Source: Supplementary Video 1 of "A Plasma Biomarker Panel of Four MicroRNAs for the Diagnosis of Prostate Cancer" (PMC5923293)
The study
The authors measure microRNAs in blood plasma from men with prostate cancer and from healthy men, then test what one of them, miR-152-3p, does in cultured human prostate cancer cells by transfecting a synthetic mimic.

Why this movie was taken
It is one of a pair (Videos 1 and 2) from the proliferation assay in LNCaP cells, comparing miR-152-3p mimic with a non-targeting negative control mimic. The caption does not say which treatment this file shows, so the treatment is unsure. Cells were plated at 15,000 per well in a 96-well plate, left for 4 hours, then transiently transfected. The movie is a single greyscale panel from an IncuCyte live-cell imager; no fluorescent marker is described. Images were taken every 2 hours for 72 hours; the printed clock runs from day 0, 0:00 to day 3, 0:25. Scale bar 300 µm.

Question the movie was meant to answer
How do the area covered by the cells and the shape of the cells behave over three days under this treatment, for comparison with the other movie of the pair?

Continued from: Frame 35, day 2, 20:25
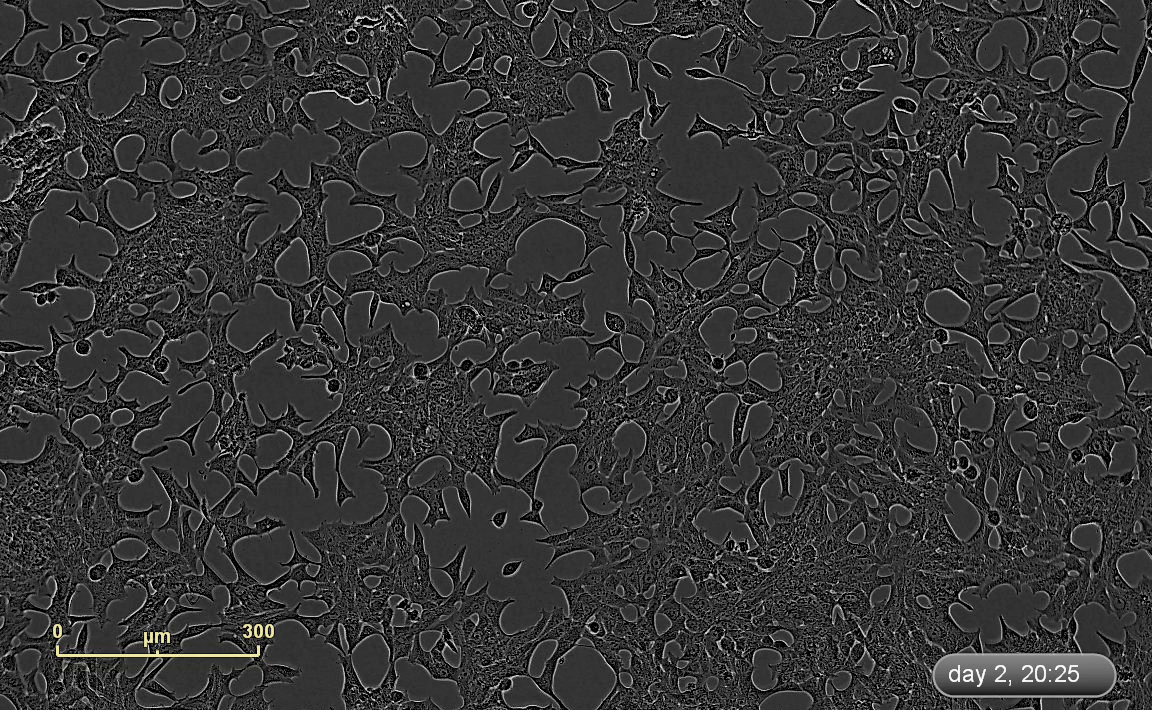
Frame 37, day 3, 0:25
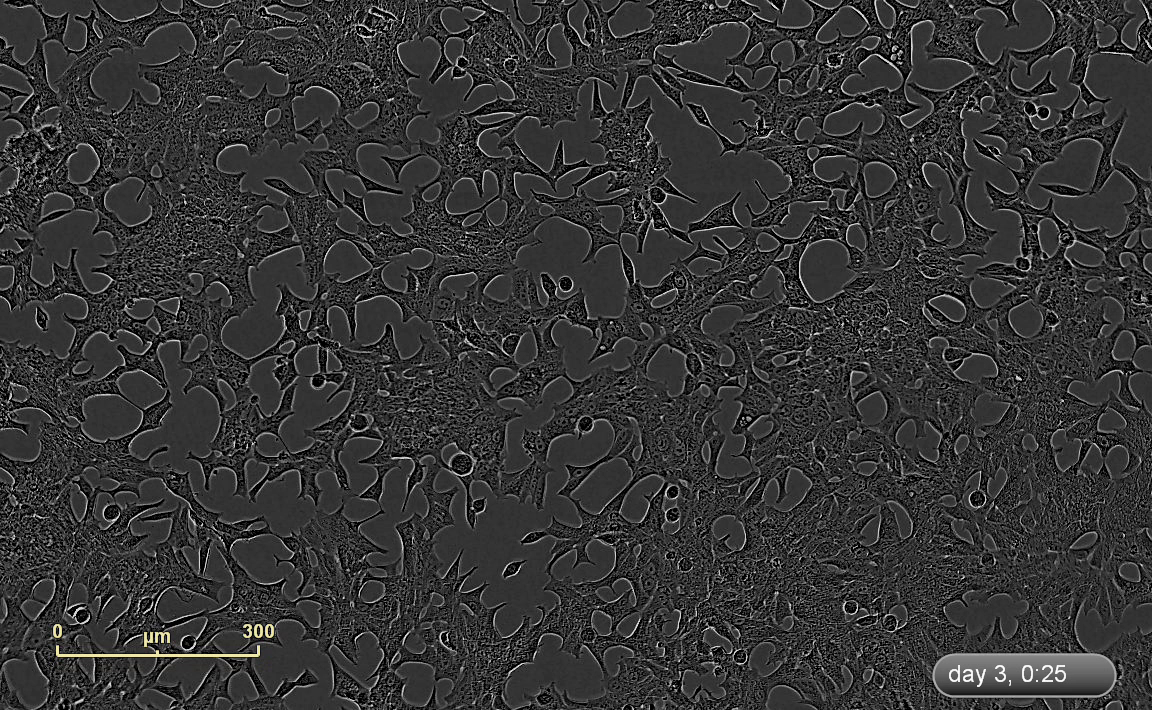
Across the right-hand sheet, the cells end the movie still turning rounding into coverage. The cluster of three round bodies is gone by 22:25 and flattened cells occupy its place, so post-mitotic re-spreading is plausible but unproven. The opening below it shrinks by 22:25 and is then split into small spaces, one holding a new large sphere.

Tension still wins locally. The cells separating the rounded central opening from the neighbouring channel hold at 22:25, then part by 0:25, merging the spaces and leaving a sphere beside a small spindle, probably through failed anchors or junctions. Left of centre, the large sphere I suspected of mitosis is gone by 22:25, but no daughters are resolved.

Over three days, scattered spheres became a nearly continuous but perforated network, about 79% of the field, built of broad, flat cells. Early gain came mainly from spreading, with division probably contributing later; coverage alone cannot separate them. The paired well, equally sparse at the start, ends at about 97%, crowded with smaller, narrower cells. These cells therefore probably divide less and spread wider, which makes the miR-152-3p mimic the likelier treatment here, though one field per treatment and no printed label leave that an inference.

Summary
LNCaP cells build coverage by anchoring to the plastic, spreading, holding neighbours and dividing. At day 0, 0:00 most are round singles and clumps. By 12:00 most have flattened into spindle or star shapes, probably through integrin adhesion and actin protrusion, so early gain is mainly spreading; the usual LNCaP doubling time is about 36 hours (PMC4223027). From then until day 1, 2:01 covered area stays level while the cells join, stretch, break and re-form a branched network, as expected if actomyosin tension competes with cell–cell junctions and substrate anchors.

After that, coverage climbs steadily. Spheres appear among flat cells, and some give way to touching pairs; the best candidate is a flat cell below the central island that becomes a doublet at day 1, 20:00 and two linked cells by 22:00. Other cells round up after links fail, then often re-spread. Islands merge into a sheet, first at lower right, and by day 3, 0:25 a nearly continuous layer surrounds many gaps. Division probably contributes to the later gain, but broad flattening of cells does too, and I did not count cells.

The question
Covered area rises from about 22% at day 0, 0:00 to 38% at 12:00, is unchanged at day 1, 2:01, then reaches 55% at day 1, 20:00 and 79% at day 3, 0:25. Shape changes from spheres to spindle, star-shaped and angular cells, then to broad, flat cells in a perforated sheet. There is no sign of widespread death.

The paired Video 2 starts equally sparse (21%) and lags at first (31% at 12:00), but has no long plateau: 46% at day 1, 2:01, 79% at day 1, 20:00 and 97% at the end. It is at day 1, 20:00 where these cells arrive only 28 hours later, and its final layer is packed with smaller, narrower cells. The cells in this movie are thus the slower-growing and flatter of the pair. In other work miR-152-3p lowers LNCaP viability and holds cells in S and G2/M (PMC5870254), so this is probably the miR-152-3p mimic and Video 2 the control. Neither movie prints its treatment, and each shows one field, so this is an inference.

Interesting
First, the gaps keep smooth, curved edges between pointed anchors, from day 1, 2:01 to the end. Contractile tension along linked cells could shape them; I am fairly confident of the pattern, moderately of the cause. Image actin and phosphorylated myosin, then inhibit myosin or cut an edge with a laser.

Second, rounding has mixed causes and durations. Many cells round and flatten within one or two images, some after a strand breaks, so counting round cells would overestimate mitosis. Yet a few stay round far longer: one single sphere for at least six hours before a pair replaced it, two others for ten hours or more on day 2. Delayed mitosis under the mimic is possible, as are weak anchorage and ill health; my confidence is low. A histone reporter imaged every few minutes in both treatments would separate them.

Third, the lower right, most crowded at the start (27% covered against about 20% elsewhere), ends at about 90% while the rest is near 75%. Neighbour contact may aid spreading or survival: very sparse LNCaP cells fail to proliferate in other work (PMC4223027). Uneven seeding alone may also explain it; I favour seeding, with low confidence. Plate defined densities and track nuclei, with and without E-cadherin blocking.

